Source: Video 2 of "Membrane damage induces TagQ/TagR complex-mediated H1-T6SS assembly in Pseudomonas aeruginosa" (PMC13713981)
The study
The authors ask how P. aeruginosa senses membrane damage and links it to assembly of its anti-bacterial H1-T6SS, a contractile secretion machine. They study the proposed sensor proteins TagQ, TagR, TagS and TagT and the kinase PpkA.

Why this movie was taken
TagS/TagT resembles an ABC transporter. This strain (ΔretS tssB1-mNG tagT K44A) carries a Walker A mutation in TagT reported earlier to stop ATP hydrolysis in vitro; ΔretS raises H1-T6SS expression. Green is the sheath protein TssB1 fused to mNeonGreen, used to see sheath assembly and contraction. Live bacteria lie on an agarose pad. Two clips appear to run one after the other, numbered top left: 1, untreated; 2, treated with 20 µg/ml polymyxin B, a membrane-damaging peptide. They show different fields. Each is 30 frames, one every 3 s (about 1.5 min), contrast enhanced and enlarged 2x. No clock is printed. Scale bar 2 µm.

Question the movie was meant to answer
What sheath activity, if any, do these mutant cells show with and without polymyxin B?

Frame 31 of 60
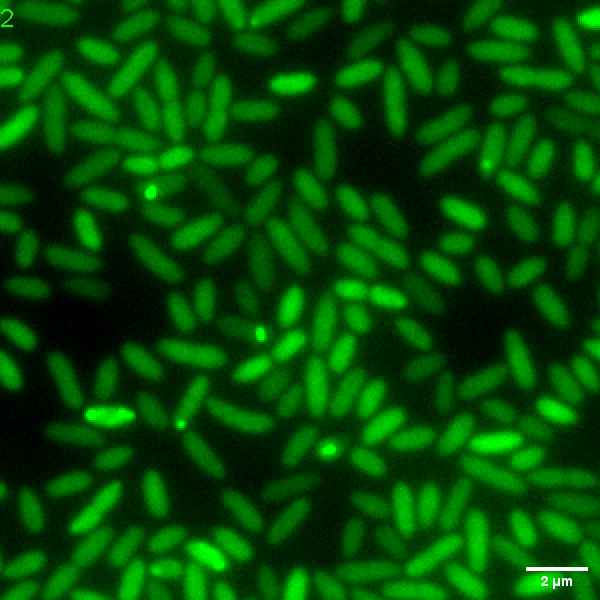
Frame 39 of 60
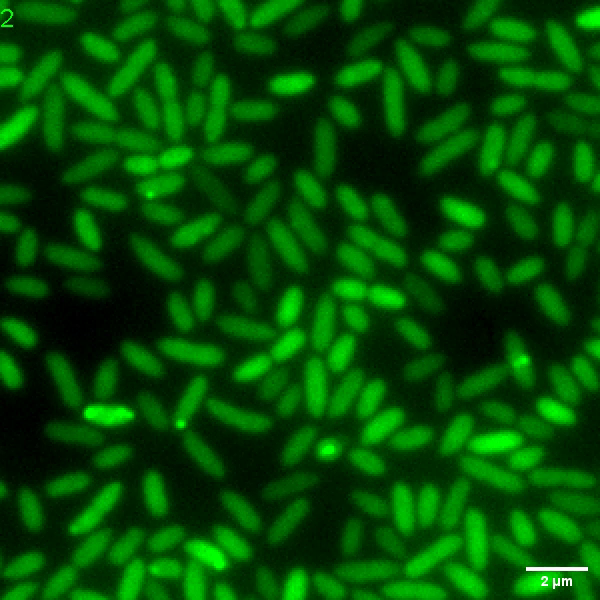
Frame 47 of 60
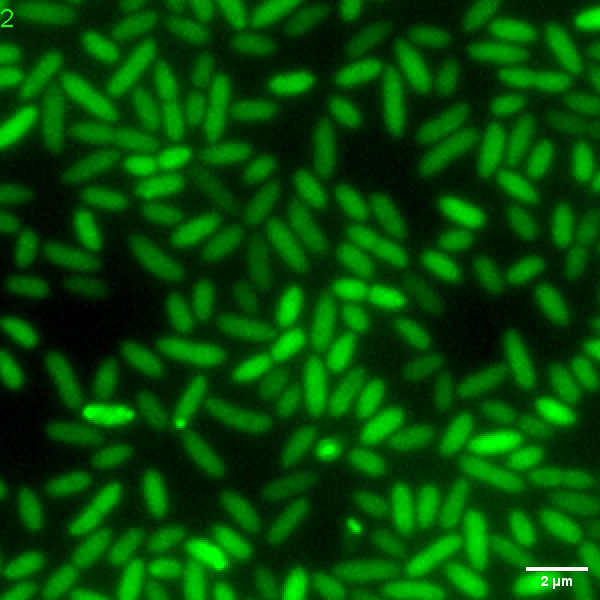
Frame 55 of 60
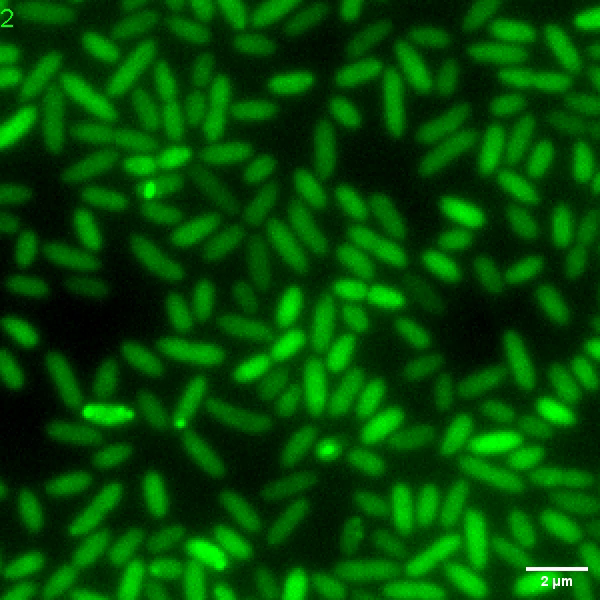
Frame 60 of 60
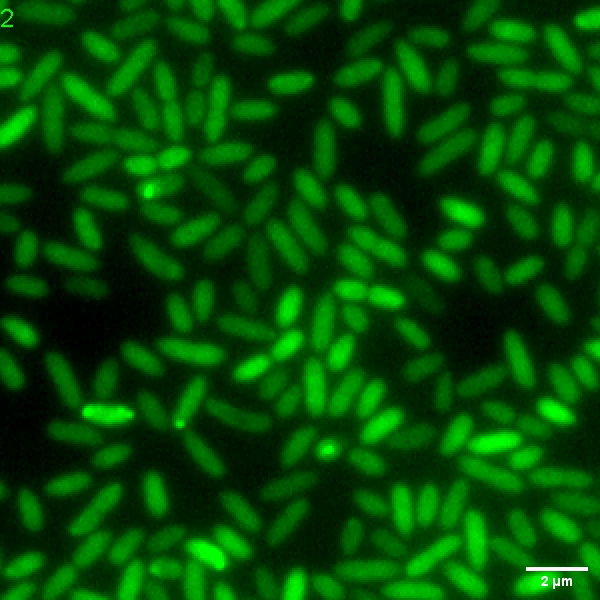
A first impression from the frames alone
A contracted sheath breaks into separate pieces that linger before dissolving. Seen: one compact sheath (frames 44-47) becomes two or three separate spots in the next 3 s step (frames 48-49). These stay apart for several frames and fade as the cytoplasm refills. In the untreated polar sheaths, the signal instead shrinks toward the pole as one body (frames 19-24). Known: ClpV unfolds contracted sheath subunits. Inference: disassembly may take two routes, shrinkage of an anchored sheath or severing of one that has come loose. Loss of the baseplate anchor in a damaged envelope could favour severing. The spots could instead be new small assemblies.

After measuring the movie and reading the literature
Spent bacterial weapon sheath splits in two
After firing, the spring-like sheath of a bacterial weapon can break into two pieces that fade separately; I saw ten likely cases, five of them in cells never given a membrane-damaging drug, so drug damage is not required.

The cause of the break is untested: no ClpV1, baseplate or anchor marker is present, and the source paper's Fig. 4 could be read only through its legend.

The Pseudomonas H1-T6SS fires by shortening a sheath of TssB1/TssC1, which must then be taken apart for reuse. The first reader saw one spent sheath break into pieces and suggested that envelope damage had loosened it.

The break is real. In the polymyxin clip one cell shows a spot near the pole (frame 41), an extended rod (42-43), a shorter, brighter body (44-47), then two spots at its ends (48). The line profile goes from one peak to two, and whole-cell signal changes by 3%, within its drift. This argues against chance growth of two new sheaths. There are two pieces, not three; one stays near where the sheath began, the other moves by about 0.3 µm. Two untreated polar sheaths in this movie mostly shrink as one body, although one looks two-lobed at frame 14.

The proposed cause is not supported. I judged ten splits by eye, five in untreated cells: four TagQ-FLAG and one parental. Among 100 automatically listed focus losses, splits made up four of 33 untreated and three of 67 with membrane-damaging agents. This is not a rate: three splits, the main one included, escaped the list. Counts also cut against generality. None of 23 losses in treated parental cells split, and three of four listed untreated splits came from one field. Visible shortening beforehand was seen in four of ten splits, and signal was measured in only one. Split sheaths tended to be longer (p=0.013), but long bodies are easier to resolve and two were not long.

The best reading is that a contracted sheath can come apart internally during recycling, with or without peptide. ClpV1 is the obvious candidate, by inference only. The idea is in print: a review reports the suggestion that the P. aeruginosa sheath is first fragmented, exposing ends for further disassembly (PMC4632598). Breakage of mutant or over-long sheaths is known in other species. What may be new is the live image; my searches covered only open papers and abstracts. The source paper counts spots on single frames, and I found no mention of disassembly there.

Faster imaging with labelled ClpV1 and a baseplate protein, blinded scoring, and sheaths matched for length would show whether this is a regular step or an accident. Deleting TagJ would probe the published proposal.

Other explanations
(1) Peptide damage frees the sheath from its anchor and this causes severing: about 8%. For: the main case is in the treated clip and one piece wanders. Against: 5 of 10 splits untreated; listed losses 4/33 untreated against 3/67 treated (difference not formally tested); one piece stays near the nucleation site. Anchor loss without peptide is untested. (2) Two new assemblies replace the old sheath: about 7% in the main cell. Against: same-frame replacement at its two ends, signal unchanged, neither spot extends. For: some flagged cases elsewhere (Video 3 frames 70-78 and 76-82) do look like a new assembly and were excluded; for nine splits no signal test was made. (3) Two sheaths side by side drifting apart: about 8% in the main cell, where frames 41-43 show one spot growing into one rod. More open for splits whose assembly was not followed. (4) Focus, compression or saturation: about 2%; split frames are unsaturated and the neighbour is steady. (5) Breakage by bending, known for mutant sheaths: possible for the long curved sheath of Video 3, unlikely for the short straight one here.

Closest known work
Nearest: PMC4632598 (opened; review). It reports the suggestion that in systems such as P. aeruginosa H1-T6SS, ClpV first fragments the contracted sheath, exposing ends for TagJ/ClpV. Same: organism, machine, step. What is left as new: a live image of one contracted sheath becoming two pieces, and its occurrence without peptide; the mechanism is not shown. PMC4239648 (not opened; abstract): probable origin of the proposal, not verified. PMC5797969 (opened): V. cholerae mutant sheaths broke on bending and were then disassembled; contracted sheaths often leave their attachment site. PMC6745524 (opened): over-long sheaths break without TagA in E. coli; part of a sheath may contract. PMC7896307 (opened): P. putida cycle; broken or floating sheaths without TagA. PMC5481754 (opened): Francisella contracted sheaths need ClpB; cell fluorescence similar before and after a cycle. PMC5511345, PMC5048182, PMC4969574 (opened): ClpV disassembly, no live splitting in the passages read. PMC6450956 (not opened): bidirectional contraction in E. coli.

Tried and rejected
Three pieces: only two peaks above noise. Peptide favours severing: not supported by 4/33 untreated against 3/67 treated. Two clean routes, anchored against loose: one piece stays near the origin, so not supported. A length rule: weak, and confounded by resolution. The automatic split flag was unreliable (14 flags, several neighbouring foci or new assemblies; it missed two clear splits), so counts rest on inspection. Ambiguous and not counted: Video 1 frames 45-47, and in this movie the focus at (526,361), frames 39-40, and an untreated polar sheath at (229,234), which looks two-lobed at frame 14. Video 1 clip 7 (noise) and the EDTA clip (crowded foci) were left out of the event count.

